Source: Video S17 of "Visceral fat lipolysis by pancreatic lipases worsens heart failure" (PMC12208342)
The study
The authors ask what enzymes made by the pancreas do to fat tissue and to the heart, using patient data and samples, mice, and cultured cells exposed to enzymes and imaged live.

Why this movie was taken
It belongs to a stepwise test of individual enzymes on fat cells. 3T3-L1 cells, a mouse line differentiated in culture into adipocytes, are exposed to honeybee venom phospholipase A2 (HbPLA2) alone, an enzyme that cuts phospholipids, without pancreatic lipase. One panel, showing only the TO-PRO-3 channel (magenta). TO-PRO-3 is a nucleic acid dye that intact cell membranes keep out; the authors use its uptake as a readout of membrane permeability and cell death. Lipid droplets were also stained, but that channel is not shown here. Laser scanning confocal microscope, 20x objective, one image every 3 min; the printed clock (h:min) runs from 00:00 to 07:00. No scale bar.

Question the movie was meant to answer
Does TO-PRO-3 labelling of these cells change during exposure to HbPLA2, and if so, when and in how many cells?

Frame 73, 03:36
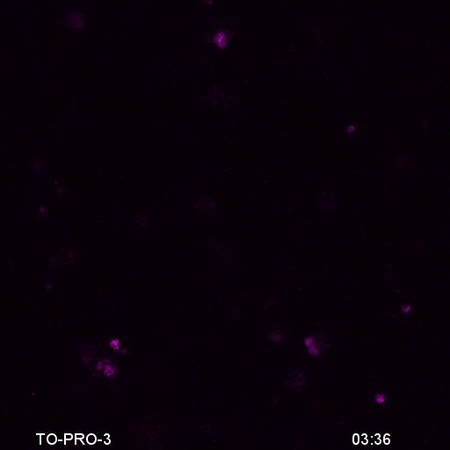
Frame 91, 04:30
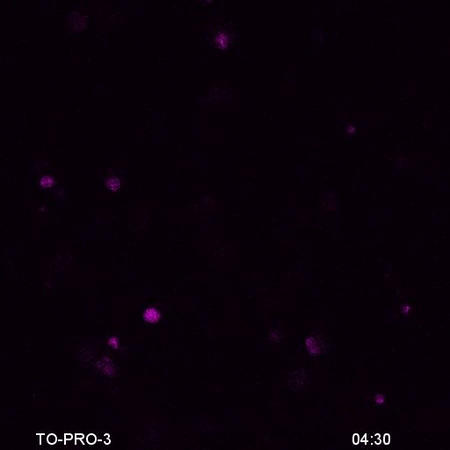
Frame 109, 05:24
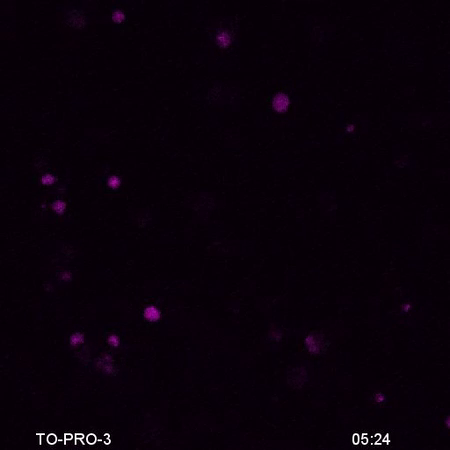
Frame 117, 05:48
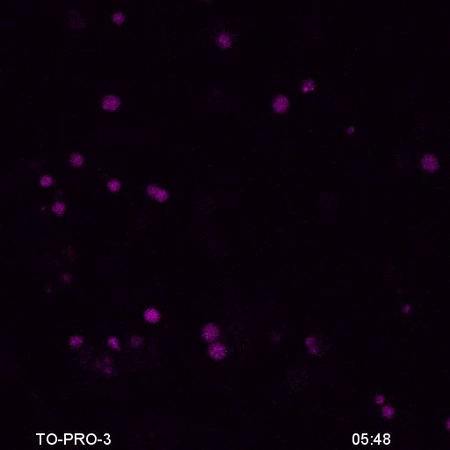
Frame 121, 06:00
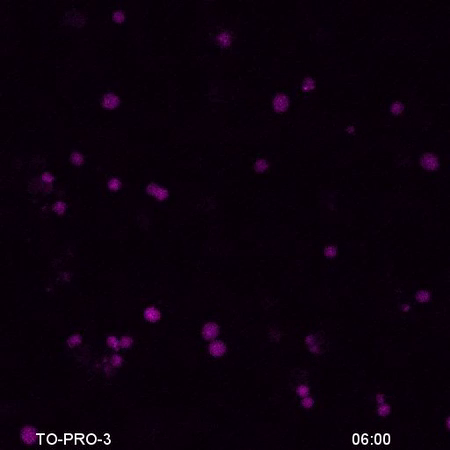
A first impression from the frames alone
Hours-long lag, then accelerating loss of the TO-PRO-3 barrier with HbPLA2 and no lipase. Seen: about half a dozen labelled bodies at 00:00, only one new site (01:21) before 03:57, then an accelerating rise to more than sixty by 07:00 with no plateau. If HbPLA2 were simply opening membranes on contact, failures should start early and slow as cells run out. A rising hazard after about four hours suggests cumulative damage, exhausted repair or re-esterification, or a secondary death programme. Inference: phospholipid cleavage may be tolerated until a limit that differs between cells. The study's untreated movie gains only about two sites, so culture stress alone is unlikely, but it is a separate field.

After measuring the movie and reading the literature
Fat cells rupture late in phospholipase movie
In one field of cultured fat cells, labelled as exposed to bee-venom phospholipase A2, 56 of the 61 dye-filled nuclei that appeared from 03:57 onward did so after 05:00 and at a rising rate, but the paper's own figure gives the same field other times, so the delay after adding the enzyme, and its cause, are not established.

Limits first. Cause cannot be tested here: there is no movie with inactive enzyme, a dose series or lipid measurements, no second field of this condition, and no record of when the enzyme went in.

What happens. In this one field, for nearly four hours on the printed clock, there are six to nine bright bodies and one clear new one at 01:21. The first bright new nucleus appears at 03:57. Of 61 new sites from then to 07:00, 56 come after 05:00, in growing numbers per half hour. Old bodies dim over the movie, so detector drift does not make the rise.

The merged companion, Video S16, shows the same field at another crop. Cells lose their outline and leave a droplet cluster with a stained nucleus (by eye). Dye entry is abrupt: 50 of 52 measurable nuclei fill within two frames. S16 runs to 09:30 and its counts level off near 100 after about 08:30, so the missing plateau reflects where Video S17 stops.

The rate per surviving cell rises. After merging nuclei into cells and starting the clock at 5 h, a rising hazard fits better than a constant one (75 cells, shape 1.4-1.7). Survivors were assumed, not counted. One untreated adipocyte field gains no persistent nuclei in 7 h at the same threshold. HeLa cells with this enzyme show the same shape but faster (median 1.25 h against 6.75 h). Against a fixed adipocyte tolerance, adipocytes given enzyme plus lipase begin at about 1 h.

What it may mean. The best account is resistance followed by failure as damage or vulnerability builds. This is inference, and an ordinary idea: venom phospholipases typically spare healthy cells until their membranes change (PMC3591165, PMC3806724). Uneven delivery may contribute: cells 35-60 px apart fail modestly together, but closer pairs do not and there is no field-wide gradient.

The main caution is time zero. The paper says integrity is lost 'starting at 1 h'. Yet the '1h' TO-PRO panel of Figure 7C, from this field, matches about 05:45 on the movie clock; the '6h' merge matches about 06:50 and the '6h' brightfield about 08:50 (visual matching). No single offset reconciles these. Either the figure's times are loose or the clock includes a wait before the enzyme. The late, accelerating rupture is real in this field; an enzyme-dependent lag of hours is not established. mmc25.pdf was not opened.

Deciding tests: a recorded addition time, inactive enzyme, dose series, replicate fields and lysolipid measurements over time.

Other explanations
Not mutually exclusive.
1. The clock is not time since enzyme (about 35-40%). Figure 7C is the same field (landmarks matched by eye). All 7 nuclei or bodies I read from its '1h' TO-PRO panel have S16 onsets between 03:57 and 05:42, and nuclei appearing from about 05:51 are not seen in it, so it sits near 05:42-05:48. Its enzyme arrow is drawn after '0h'. For: addition near 04:45 would give a lag like HeLa's. Against: the first rupture is at 03:57; the '6h' merge fits about 06:48-07:00 but '6h' brightfield/green fit about 08:45-09:00, so no single offset works; the largest brightfield jumps are at frames 3 and 13, none exceptional near 04:45, and the control also jumps most at frame 3.
2. Uneven delivery, local conditions or spread between neighbours (about 15-20%). For: after merging, cells 35-60 px apart fail closer in time than chance (74 pairs, 0.86 vs 1.13 h, p 0.002); HeLa also (89 pairs, 0.47 vs 0.59 h, p 0.004), with a y gradient (rho -0.30, p 0.005). Against: no field-wide gradient in adipocytes (rho -0.13 and 0.07, n.s.); no effect at 15-35 px (p 0.88), though merging removes close pairs; only trends at 60-130 px (p 0.06-0.09).
3. Culture stress or phototoxicity alone (about 5%). Against: 0 new persistent nuclei in 7 h in the one untreated field. Separate dish; vehicle matching is not documented.
4. Focus, gain or bleaching artefact (<3%). Against: cells visibly lose their outlines and old bodies dim.
5. Lipase in the dish as the cause of onset (low). The red background in S16 rises only after about 07:45.

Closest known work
Nearest opened outside paper: PMC3591165 (passages): healthy lymphoma cells typically resist snake-venom sPLA2 and become vulnerable during drug-induced programmed death, sorted by propidium iodide into dead, susceptible and resistant. Same: resistance first, then cell-by-cell susceptibility. Differs: enzyme, suspension cells, drugs.
PMC3806724 (passages): quiescent membranes support little sPLA2 activity until stress exposes phosphatidylserine. Same idea; other enzymes and cells, short assays.
PMC12208342 (source, passages): same field and the claim that HbPLA2 permeabilises adipocytes; gives onset as 1 h and shows no adipocyte time course in the figures viewed.
PMC2800117 (abstract only): bacterial phospholipase A cytotoxicity depends on lysophospholipid production.
Left as new: only the single-cell timing in one adipocyte field (late, accelerating, abrupt) and its mismatch with the figure's time labels.

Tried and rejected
Duplicate frames: none. Drift about 1 px. Bleaching or gain as the source: wrong direction. Constant hazard after a delay: fits worse, even from 5 h, with survivors assumed. Raw neighbour synchrony (0.40 vs 1.18 h at <22 px) was largely nuclei merged as one cell; after merging only 35-60 px stays clear and 15-35 px shows none. Brightfield footprint as a sign of early enzyme action: about 5-6% fall in treated and control alike, uninformative. Brightfield jump as an addition mark: frame 3 jumps in both, not diagnostic. Control at lower thresholds: 16 new peaks at 10 and many more at 8, dim and mostly short-lived; 0 at 14. The first reader's 'about two' control gains were not reproduced at that threshold.

